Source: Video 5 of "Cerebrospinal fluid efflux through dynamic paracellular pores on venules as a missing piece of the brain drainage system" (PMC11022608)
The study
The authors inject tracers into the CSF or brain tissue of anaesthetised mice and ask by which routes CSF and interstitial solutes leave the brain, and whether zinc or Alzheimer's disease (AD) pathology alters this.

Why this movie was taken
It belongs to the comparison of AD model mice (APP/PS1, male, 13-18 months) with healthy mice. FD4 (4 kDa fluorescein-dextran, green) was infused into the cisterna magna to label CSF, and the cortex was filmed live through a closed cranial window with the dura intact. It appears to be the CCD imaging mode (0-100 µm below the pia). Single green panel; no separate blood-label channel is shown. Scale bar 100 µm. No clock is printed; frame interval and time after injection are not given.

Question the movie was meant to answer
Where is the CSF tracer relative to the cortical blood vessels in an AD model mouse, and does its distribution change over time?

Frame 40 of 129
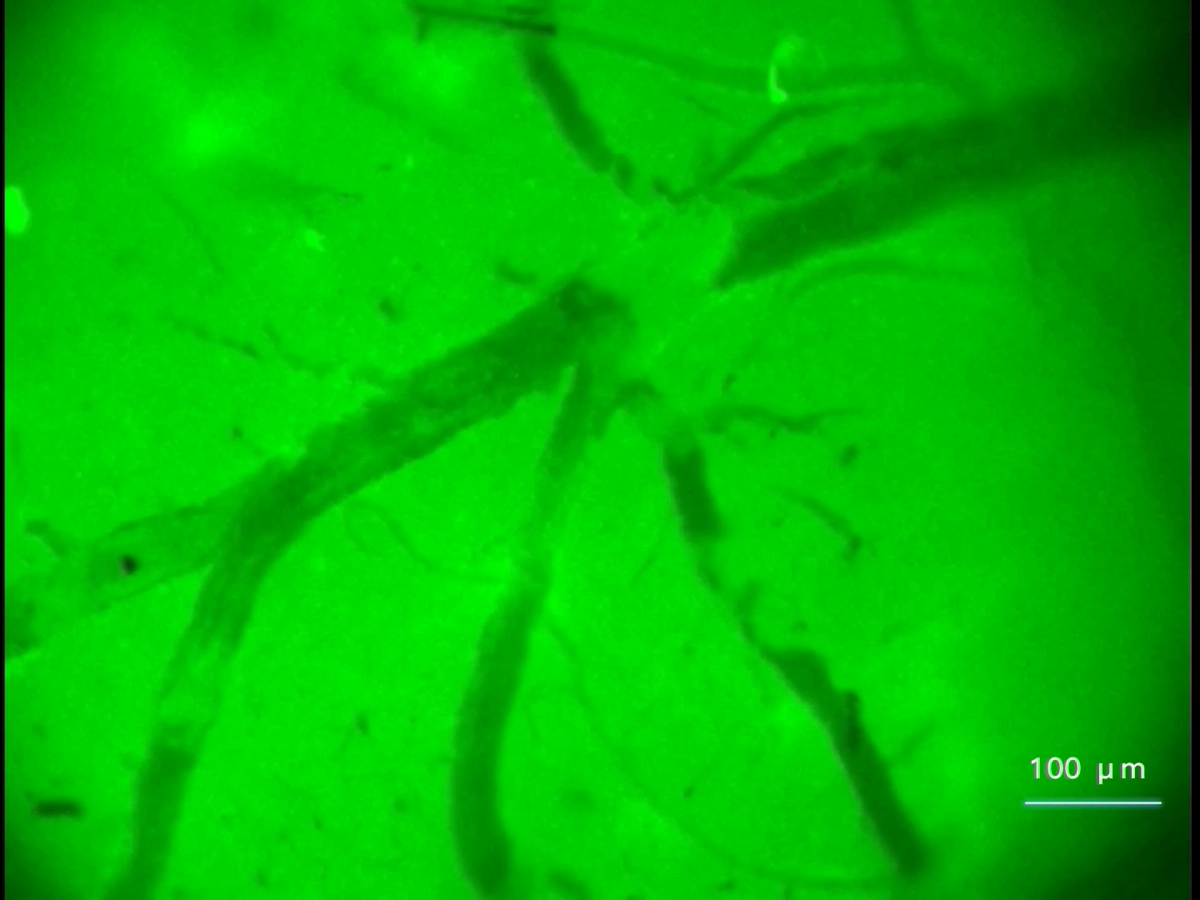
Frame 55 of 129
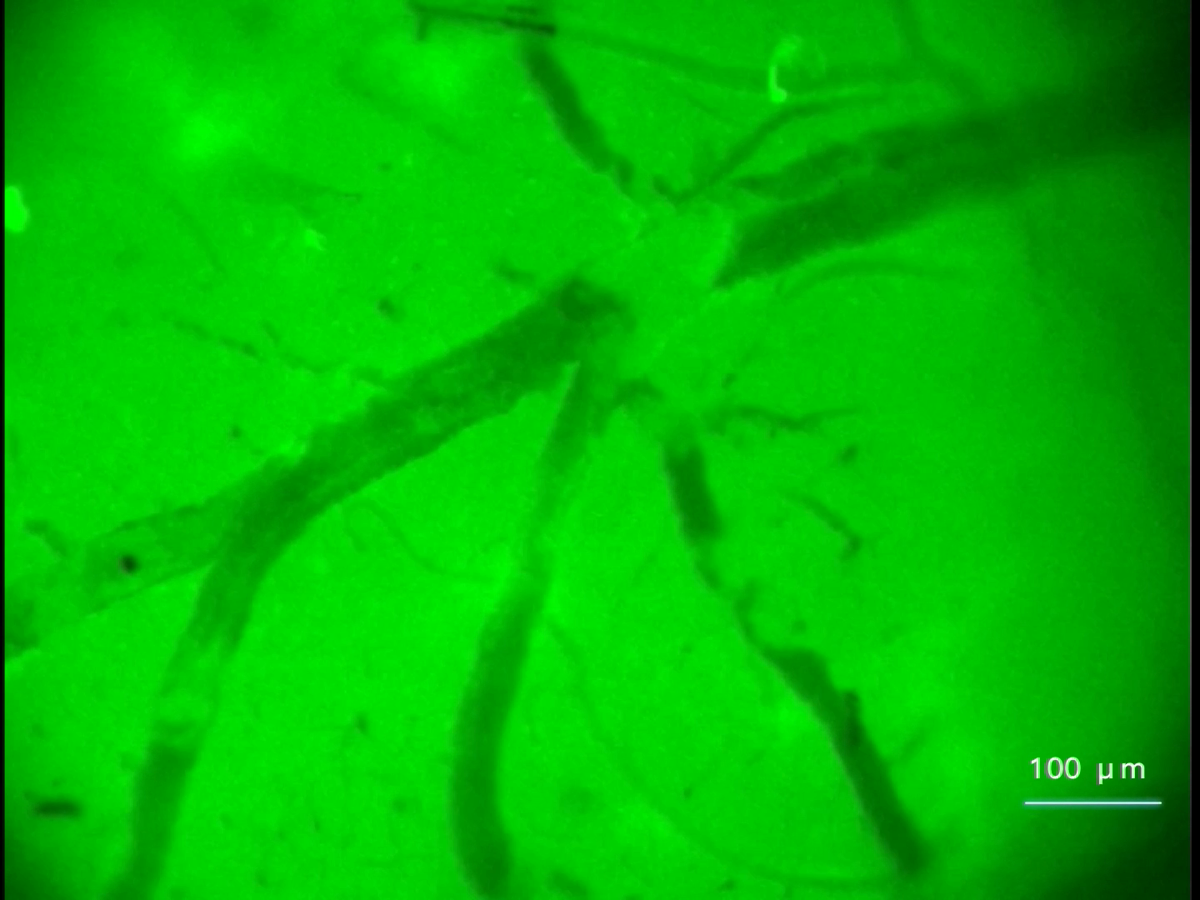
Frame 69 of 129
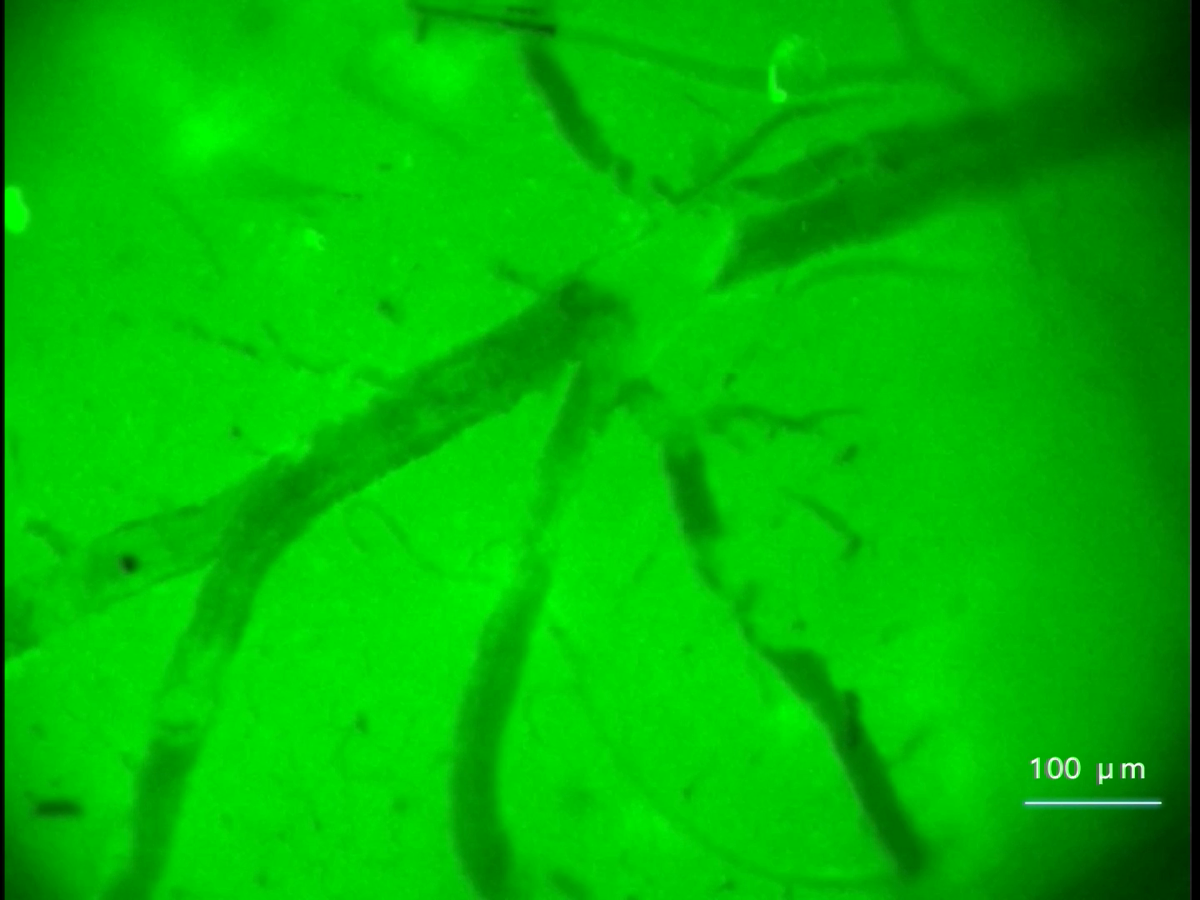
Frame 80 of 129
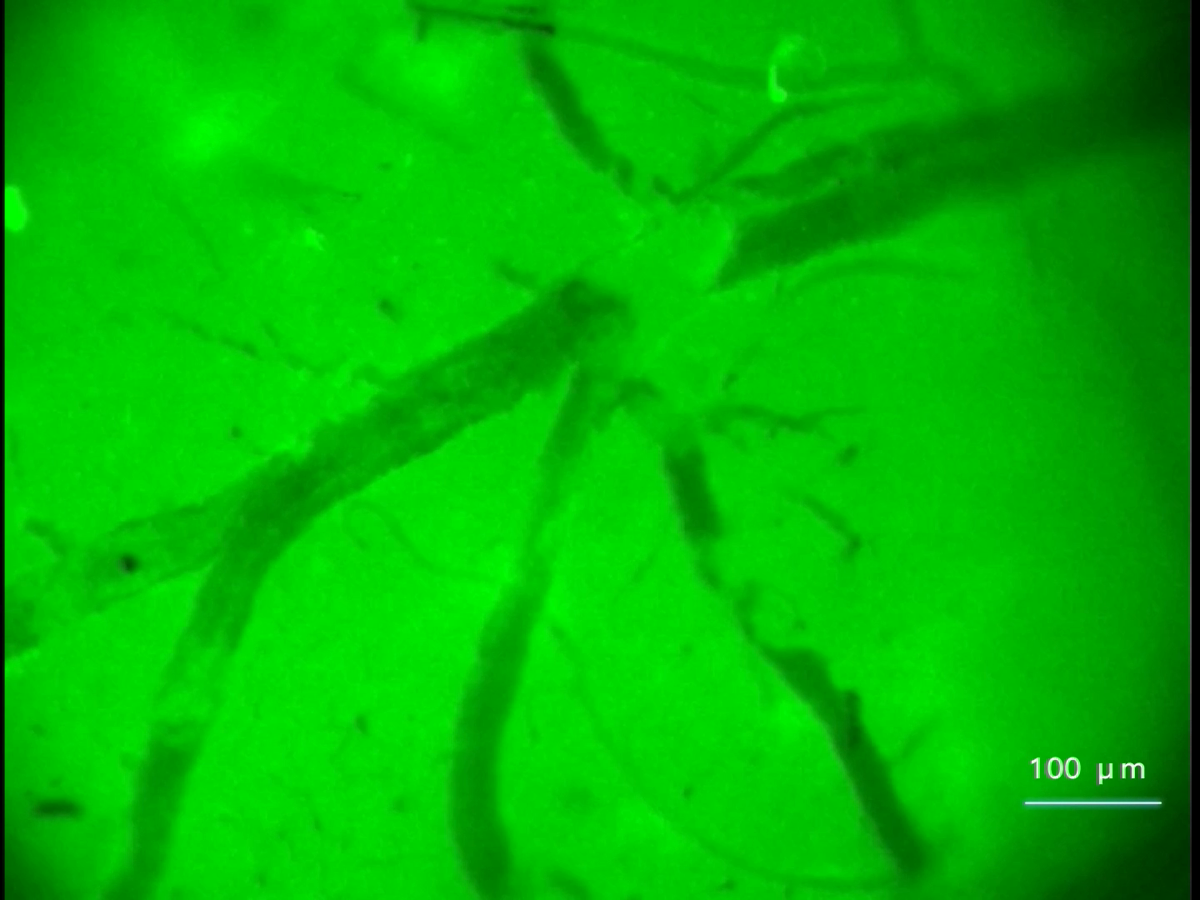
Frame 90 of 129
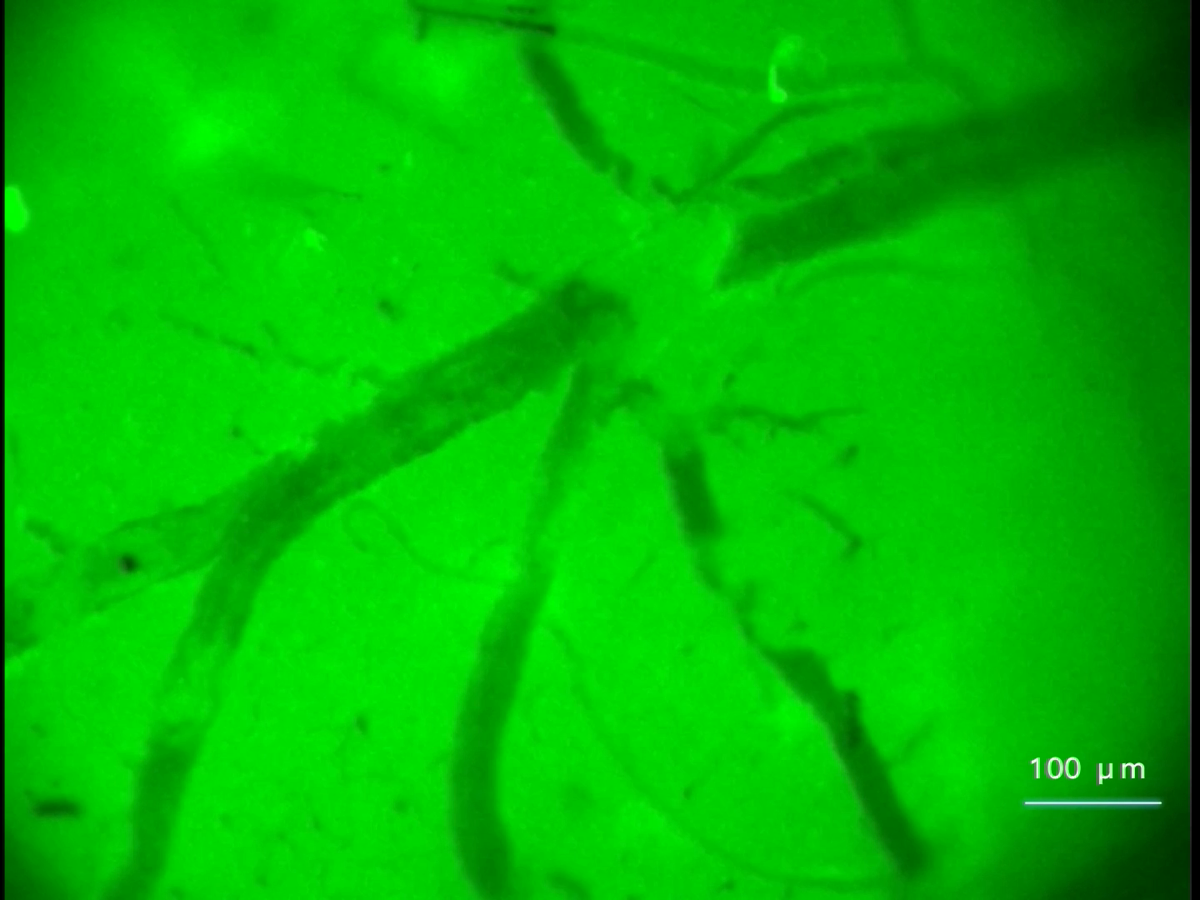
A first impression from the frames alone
FD4-bright cap grows as the adjoining red-cell column recedes, and nowhere else. Seen: the cap nearly doubles in area and brightens by about 8%, while the gap beside it stays unchanged. The bright side of the column's edge recedes by about 6 µm, and areas between vessels show no local FD4 gain or loss. Faint texture in the same vessel moves about 15 µm away from the confluence, so the edge recedes less than half as far as the blood appears to travel. A free plasma slug following the column should keep pace with it. The mismatch suggests partial mixing, continued red-cell supply past the edge, or tracer outside a thinning column. This is the only local tracer change in the movie and bears directly on whether CSF tracer meets blood, but intraluminal FD4 is not shown.

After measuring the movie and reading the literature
Blood streams from a nearly still bright edge
In one filmed brain vein of an Alzheimer's-model mouse, the mottled pattern of the blood streams away from a bright, slowly brightening edge that itself hardly moves, so the edge is not simply the tail of a departing column of blood.

What is not shown comes first. I could not track red cells across the bright gap: correlation there equals shuffled order. One green channel gives no depth, no blood label and no proof that FD4 is inside the lumen. Everything below concerns one edge in one vessel of one movie.

What is seen. The dark blood column ends bluntly beside a bright cap facing the confluence, and the cap is there from the first image. The file has 36 distinct images. After normalising to the gap the cap brightens by about 3%, steadily from image 12 (rho 0.93). Its area grows 1.4 or 2.8 times depending on threshold. Focus, drift and sampled landmarks outside the vessel do not explain this.

The main correction is to motion. The edge recedes only about 1-5 um depending on method; 9 of 10 lines move the same way, but unevenly. Texture inside the column moves 2.2 um per image away from the confluence, already within 10-70 px of the edge, and in 6 of 6 bins along the column. Reversing the images reverses it and shuffling abolishes it. Extrapolated, that is about 78 um over the clip, not the 15 um first reported. A free slug trailing a retreating column is thus unlikely: red cells must still be supplied at or near the edge. 'Nowhere else' also fails, since the left trunk changes more, mostly through moving texture.

Where the gap lies. Video 6 is the same field, with one unbroken dark vein across the gap. A permanent cover over the vein is therefore unlikely. Left-trunk texture moves toward the gap at about 1.25 px per image, with clean reversed and shuffled controls, as in a draining vein.

Inference. The likeliest account is a slow-flow vein with a red-cell-poor segment beside a standing boundary. Such a segment can look as bright as tissue with no tracer inside. A hidden feeding vein, transient compression, or tracer held at an entry site all remain possible; the silent gap fits the first two as well.

The paper says tracer stays at the entry for tens of seconds in Videos 5 and 6, perhaps from disrupted flow, before being flushed away. All five numbered figures were viewed; none plots the edge or cell motion. In the decoded movie the cap brightens and is not flushed. Repeats: 0 of 5 other movies show the standing edge; Video 4 shows a similar gap whose fronts move. The nearest other paper opened, PMC4605724, covers slow venular flow and aggregation without CSF tracer. What remains new is the measured mismatch, in one vessel; it does not show CSF entering blood.

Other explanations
1) Free plasma/CSF slug following a retreating column: needs the edge to keep pace with texture (about 78 um); measured 1-5 um. 0.05.
2) FD4 entering by a wall pore and held at the entry (authors' view): fits a brightening cap and the pale lane downstream of its lower end (about 3.5 px/image). No pore, blood label or depth here; the lane may be thinned red cells. 0.2.
3) Tracer or tissue outside the wall covering or compressing the vein: a fixed cover is disfavoured by Video 6, where the lumen is dark at the same place; transient compression is not excluded, and the silent gap fits it. 0.2.
4) A hidden deep or side vein feeding the column at the edge while the gap is stagnant: fits the silent gap and the standing edge equally well. Texture entering from the left trunk argues mildly against a stagnant gap. No such vein is seen in Video 6. 0.2.
5) Focus, drift, field brightness or saturation: sharpness, drift and landmarks are against it for the brightening (0.05). The exact area ratio is an effect of threshold.
Readings 2-4 can coexist with a standing boundary, so these do not sum to one.

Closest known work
PMC11022608 (source, opened): same movie; same: tracer lingering at a vein site during disturbed flow. Differs: says it is flushed away; does not compare edge with cell motion.
PMC4605724 (opened, passages): red-cell aggregation and slow venular flow in rat muscle, citing sedimentation in horizontal tubes at low shear. Same: physical ingredients of phase separation. Differs: no brain, CSF tracer or standing edge.
PMC6082273 (listing only, not opened): aggregation and sedimentation in channels with on-off flow.
PMC6015107 (listing only, not opened): CSF tracer leaving along artery walls.
Six searches returned no paper on a standing tracer/red-cell boundary in a cortical vein; that is a limited search. Left as new: the measured mismatch between streaming texture and standing edge in this one vessel.

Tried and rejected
Duplicate frames, field steps, focus and drift as causes of the brightening: rejected. Landmark controls: none sampled rises overall, though the halo below the column dips and recovers (rho 0.60 from image 12). Order-shuffled and reversed controls for flow.
Failed or adverse: no trackable texture in the gap; some threshold lines failed at the lower end of the edge; line-by-line edge shift is smaller and more scattered than the first estimate; Video 6 flow could not be tracked, compatible with faster flow but not proof; the Video 4 kymograph is spoiled by the overlaid circle and its brightness pulses, so its moving fronts rest on frames. No speed in seconds: interval unknown.

